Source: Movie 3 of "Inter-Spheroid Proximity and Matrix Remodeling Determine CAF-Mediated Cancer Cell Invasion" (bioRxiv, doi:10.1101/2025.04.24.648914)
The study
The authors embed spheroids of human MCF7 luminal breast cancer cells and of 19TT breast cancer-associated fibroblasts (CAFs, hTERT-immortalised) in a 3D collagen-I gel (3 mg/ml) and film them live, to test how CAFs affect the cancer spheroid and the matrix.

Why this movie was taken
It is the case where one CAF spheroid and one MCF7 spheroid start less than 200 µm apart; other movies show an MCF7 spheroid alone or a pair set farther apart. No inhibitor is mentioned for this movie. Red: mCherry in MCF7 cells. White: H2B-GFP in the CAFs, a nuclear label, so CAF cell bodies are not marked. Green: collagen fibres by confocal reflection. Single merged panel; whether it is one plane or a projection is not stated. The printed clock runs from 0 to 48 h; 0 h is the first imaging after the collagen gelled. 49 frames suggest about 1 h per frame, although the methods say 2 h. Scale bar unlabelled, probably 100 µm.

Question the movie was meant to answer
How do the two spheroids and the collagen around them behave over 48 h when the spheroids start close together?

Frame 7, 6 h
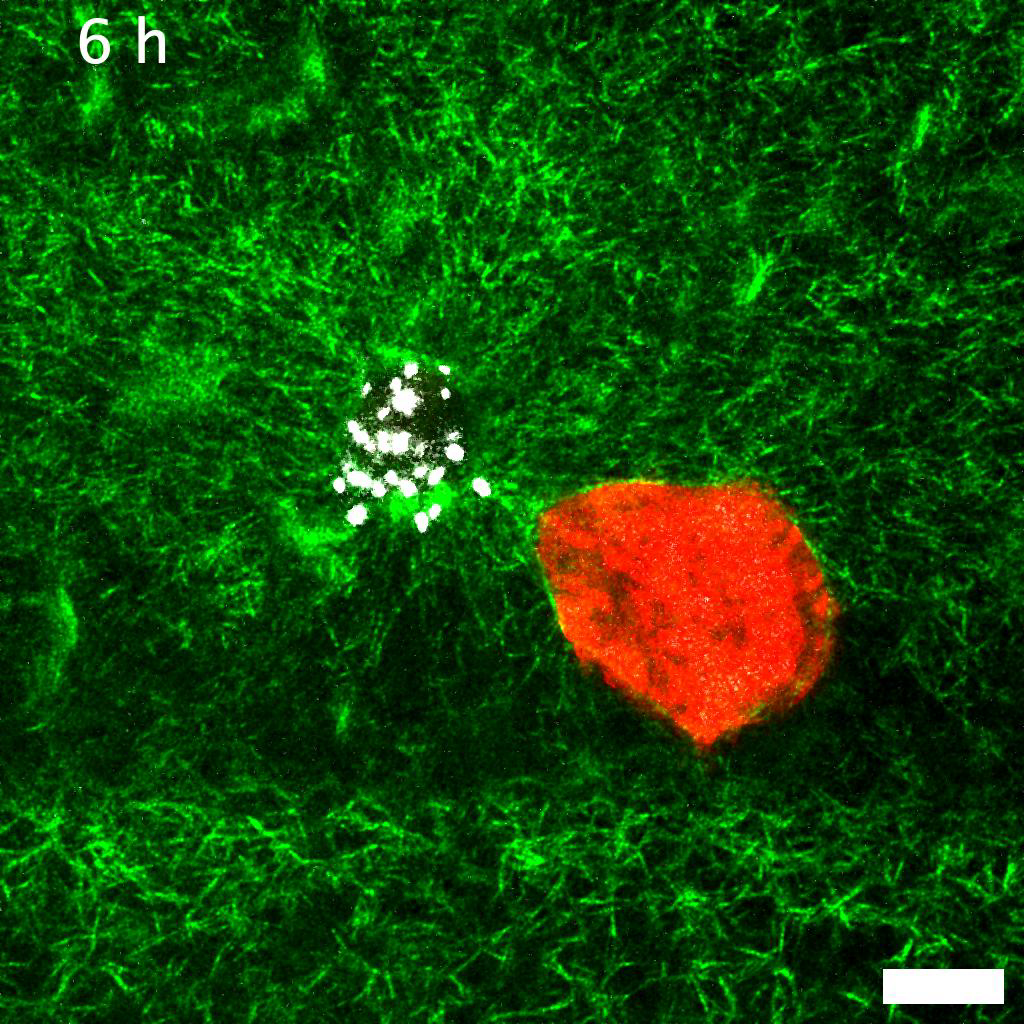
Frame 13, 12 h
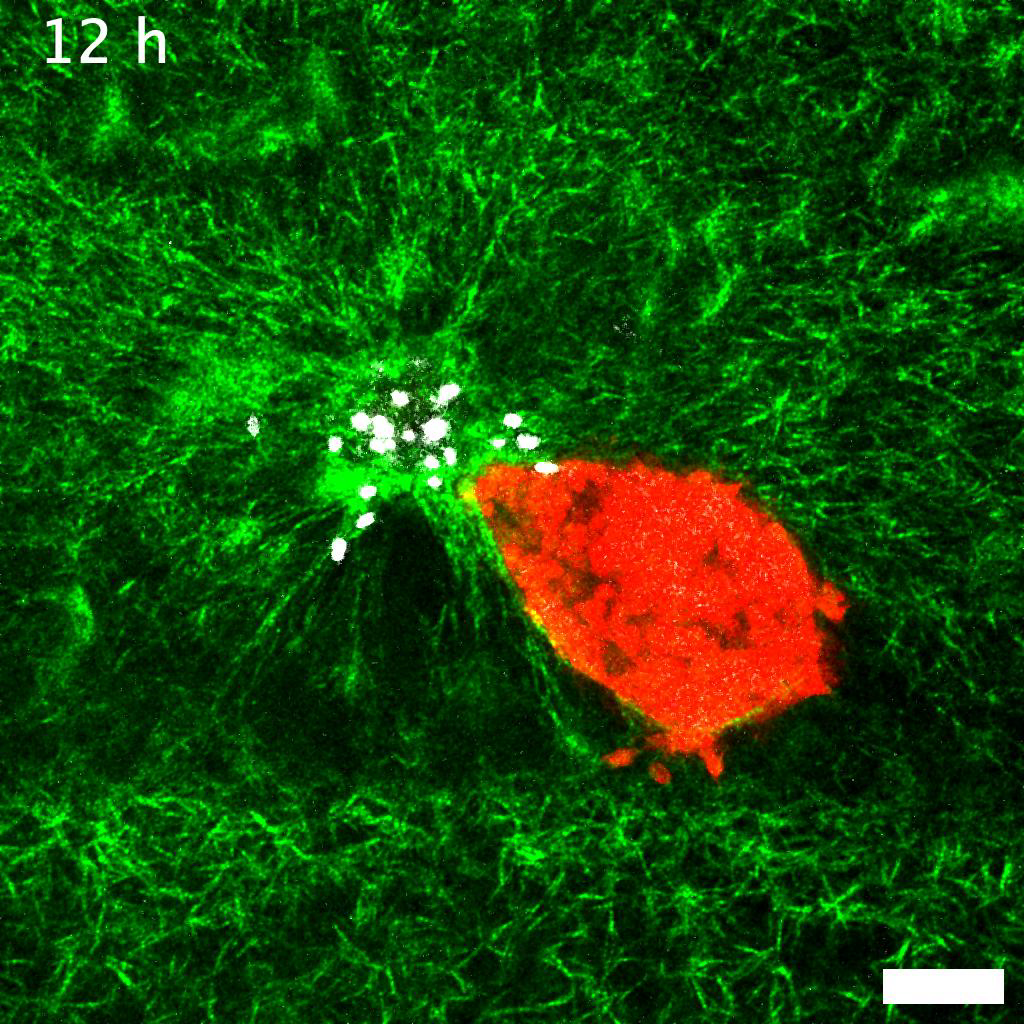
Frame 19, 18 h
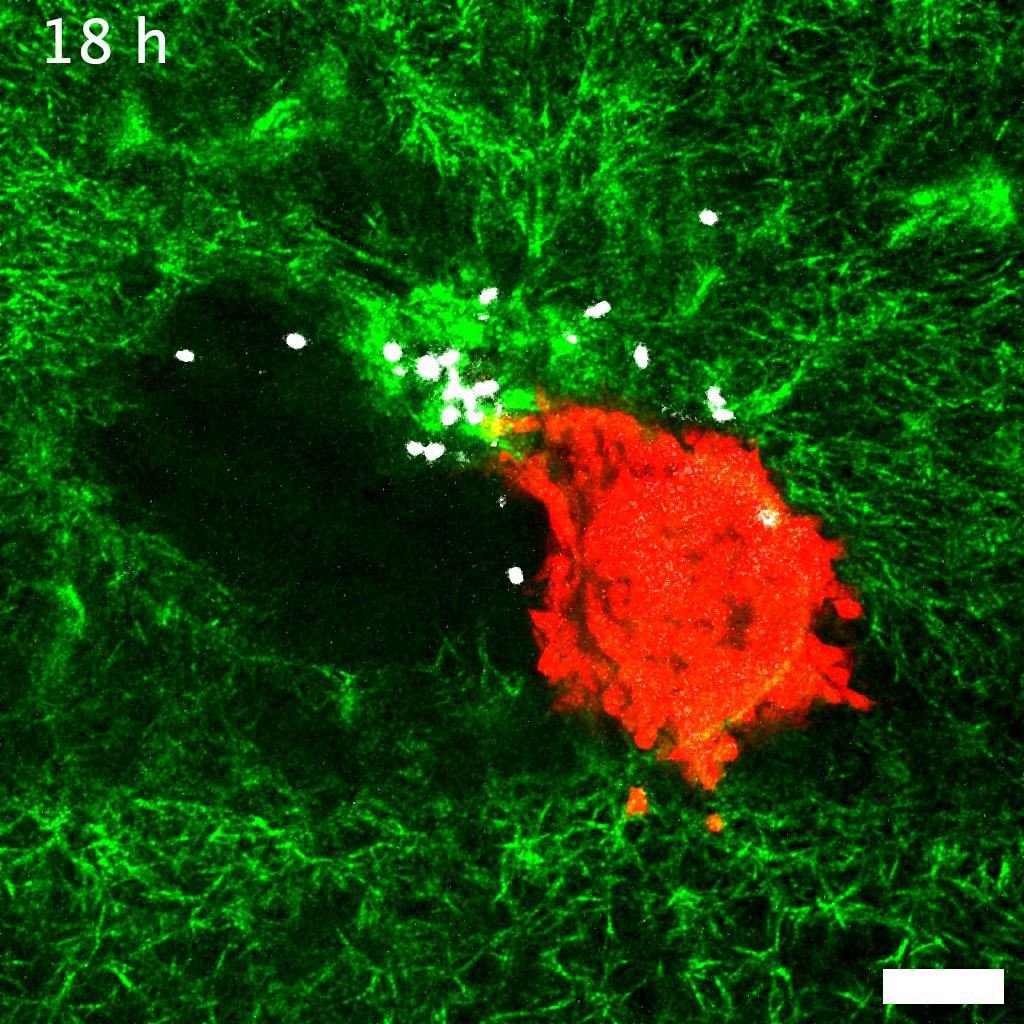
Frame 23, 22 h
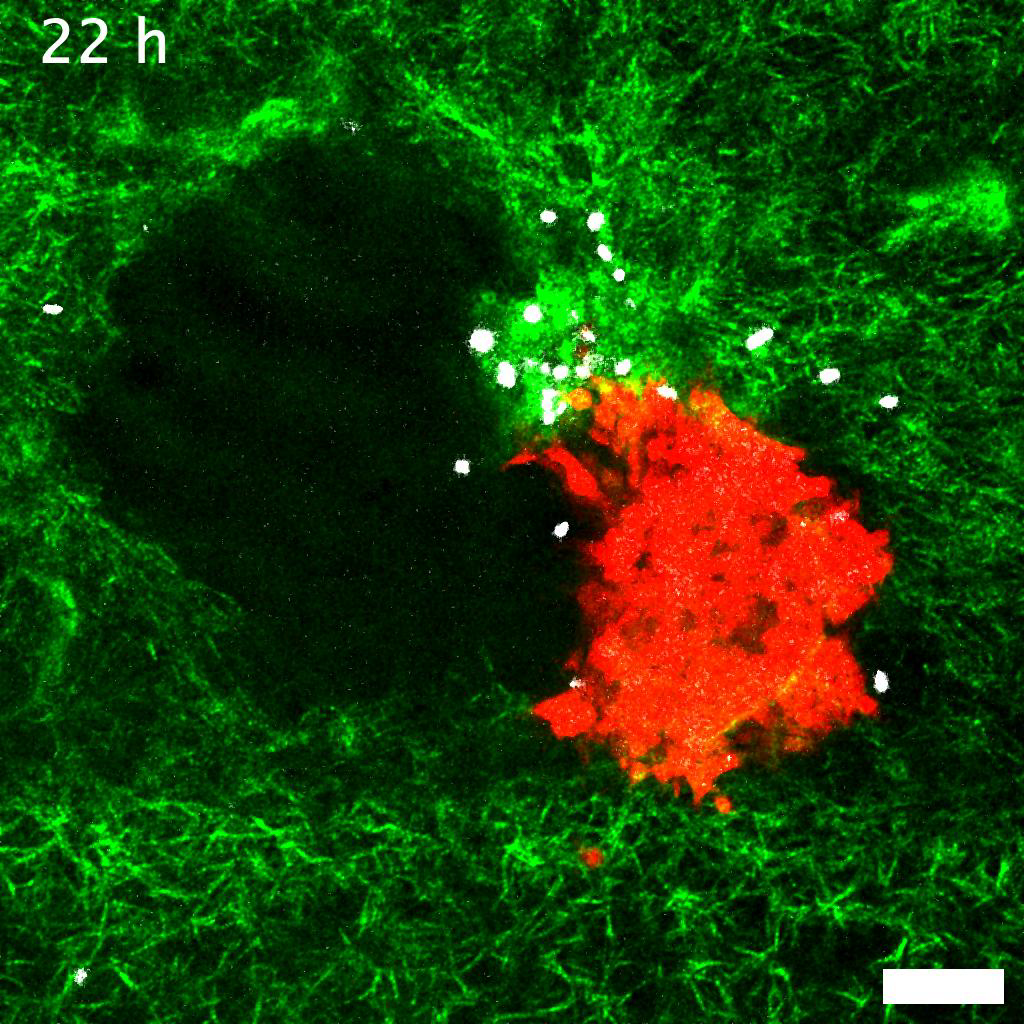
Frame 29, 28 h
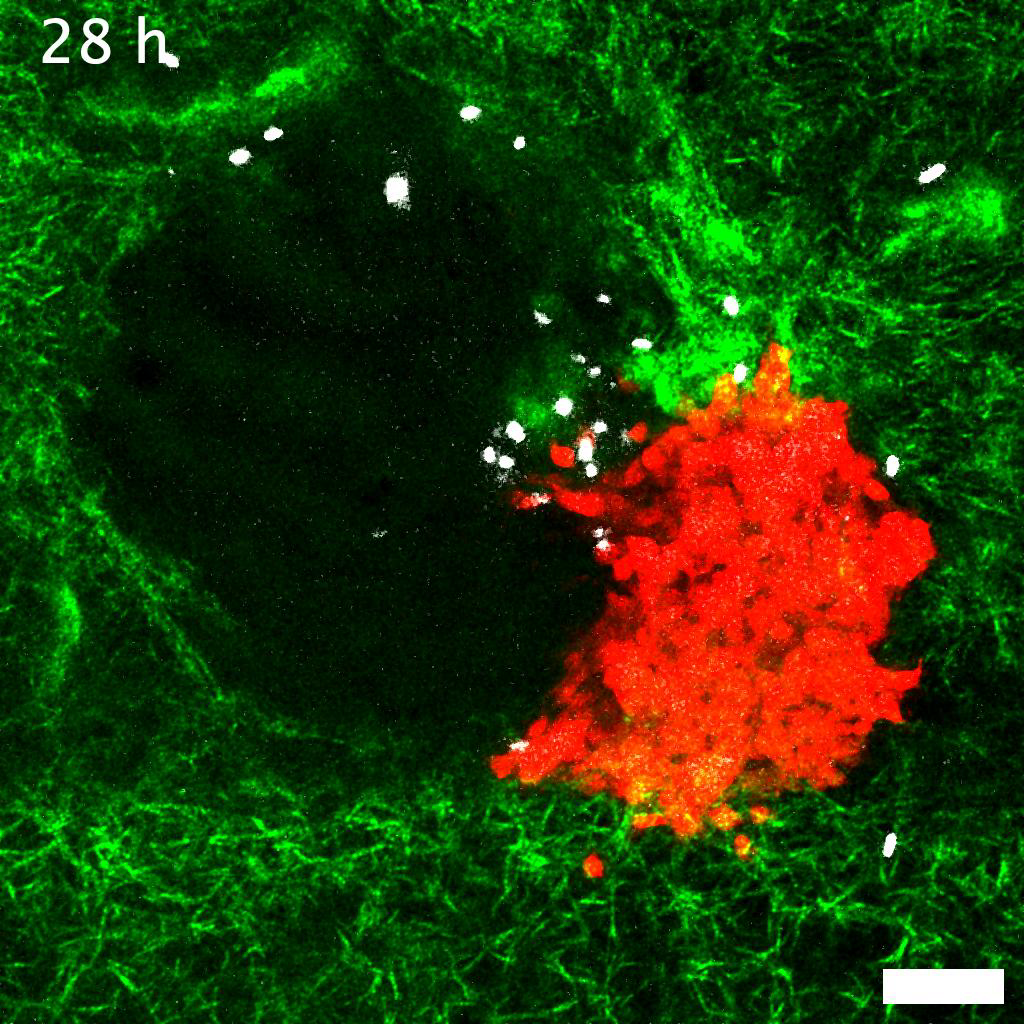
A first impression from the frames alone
A thin collagen arc marking the old spheroid border becomes enclosed as MCF7 cells spread beyond it. At 9-12 h a thin collagen-reflection line lies on the smooth lower margin. From about 13 to 22 h a similar arc persists as a continuous curve but sits inside the tumour outline, with MCF7 lobes extending a few cell widths outside it. It fades at about 23-24 h. Inference: collagen compacted against the original spheroid may act as a capsule that cells cross through gaps or pass above or below. This would separate early outgrowth, with the shell intact, from later spreading, with the shell lost. The notes do not explain this structure. The arc also works as a built-in position marker: it stays in place while lobes advance, so the lobes are moving cells rather than shifted tissue.

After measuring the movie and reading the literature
Tumour outline spreads past a thin collagen rim
In one movie, a thin bright line on the edge of a breast cancer cell cluster ends up inside the cluster's spreading outline for about ten hours and then disappears, but the cells outside it may lie above or below the line rather than having crossed it.

The key test cannot be run: these flattened movies do not show whether the red cells and the reflective line share a plane, so crossing of a shell is not established.

What is seen, in one spheroid: a thin line of reflected light lies on the far lower margin of the MCF7 spheroid. It is already part of a rim by frame 4. From about 13 h the red outline moves beyond it and the line remains inside as an arc. At 20 h the outline is 53 px, about 44 um, outside. Contrast drops from 3.2 SD at 22 h to 1.8 at 24 h and about 1 from 27 h. The observation stands.

The arc is not a fixed landmark. It retreats 15-20 px between 9 and 18 h, while nearby collagen is drawn towards the CAFs, then returns about 13 px by 22 h when that collagen is nearly still. It lags behind the leading cells, which advance 31 px in those four hours. This fits a collagen layer on the old surface better than a membrane reflection, although the return is unexplained.

Plane overlap is a strong rival. In the lower strip, fibres stay unchanged under bright red. In Movie 10, collagen texture shows inside the red outline at 0-6 h, before spreading. Beside the arc, fibre persistence under red is intermediate between matrix and tumour, and approaches tumour level only by 24-26 h. Against pure overlap, the reflection level outside the arc reaches that of the tumour by 19-22 h while the line remains. I favour overlap first and partial filling later, at about even odds.

The stated pattern recurs clearly in 1 of 5 other movies (Movie 8). Movies 1 and 2 lack it; Movie 5 has a diffuse fibre patch and Movie 10 a ring around a smaller core. Both positive cases are close pairs, but two cannot show that CAFs are required. Movie 8 is captioned BB-94 yet resembles Fig 5A's vehicle column, so protease dependence is untested. The idea of two stages split by shell loss also fails: the edge advances before the loss.

The paper's text does not describe the rim. Fig 5A shows similar rims without comment, Fig 2B skips the hours, and Figs S3 and S4 do not show it. Capsules around cancer cells are known. A finely spaced z-stack with labelled collagen at 12-24 h would decide.

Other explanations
1) Plane overlap only: the arc is the tumour edge in the reflection plane and the red outside lies above or below it. About 38% as the whole explanation; very likely contributes.
FOR: in the lower strip the fibre pattern persists under strong red (correlation mostly 0.79-0.95 over 6 h at red above 130, as before cover). In Movie 10 collagen texture is visible in an annulus inside the red outline already at 0-6 h, before spreading. Persistence outside the arc under red, 14-21 h, averages about 0.53, between tumour interior 0.44 and bare matrix 0.61, and is at or near interior level from 26 h. Red just outside the arc's middle is dim, as for out-of-focus cells. Methods: maximum projections of MCF7 for area, single collagen planes for fibres, 20 um z-steps; Fig S3 shows adjacent planes differ and fibres are pulled between planes.
AGAINST: green outside the arc rises from about 29-33 (16-18 h) to 39-42 (19-22 h), equal to the interior (42-43), while the line remains.
2) Spheroid-surface or membrane reflection, about 8%: disfavoured because the line stays behind the advancing edge; a core/outer-cell boundary could still reflect.
3) Basement-membrane shell, under 5%: untested.
4) Bleed-through or drift: rejected. Green in the saturated red mass is about 40 and does not follow red; drift is small.
Cause of loss: proteolysis, rupture and defocus cannot be separated.

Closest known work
Opened (passages around search words, not whole papers):
PMC10618488, nearest. Same: CAFs and matrix form a capsule round cancer cells, seen by collagen imaging as a tumour-stroma boundary, and contractility is needed for it. Differs: mouse tumours and 2D clusters on gels, a ring of CAFs compressing cells; no collagen line left inside a spreading spheroid.
PMC10875056. Same: MCF7 spheroids in collagen; cells break away and the mass loosens at low collagen, with matrix as a physical barrier. Differs: no rim in the passages seen, no CAFs.
Not opened, abstract only: PMC8887745 (tangential versus radial fibres and invasion; fibres set by flow), PMC4773852 (reflection imaging of radial fibres round spheroids), PMC12242829 (model of spheroid-driven network remodelling).
Left as possibly new: only the outline passing a surface collagen line, which then vanishes. Four searches of titles and abstracts cannot show that this is unpublished.

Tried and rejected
Stationary-marker claim: rejected. Bleed-through and drift: rejected. Generic interior-line detector: Movies 1 and 2 peak at 4-10 SD, Movies 3 and 8 at 8-24 SD, but it also fires at 10-18 SD on Movie 5's fibre patch, at 12-13 SD in early frames and up to 22 SD in late arc-free frames of this movie; not used as proof. Block correlation at 6 h lag beside the arc was confounded by matrix motion and repeated at 1 h lag; there the covered-interior difference is small and inconsistent (0.47 vs 0.44 at 17 h, 0.52 vs 0.50 at 18 h). MMP dependence via Movie 8: abandoned because of the label conflict. 'Early phase shell intact, late phase shell lost' as two distinct stages: not supported, the edge advances throughout.

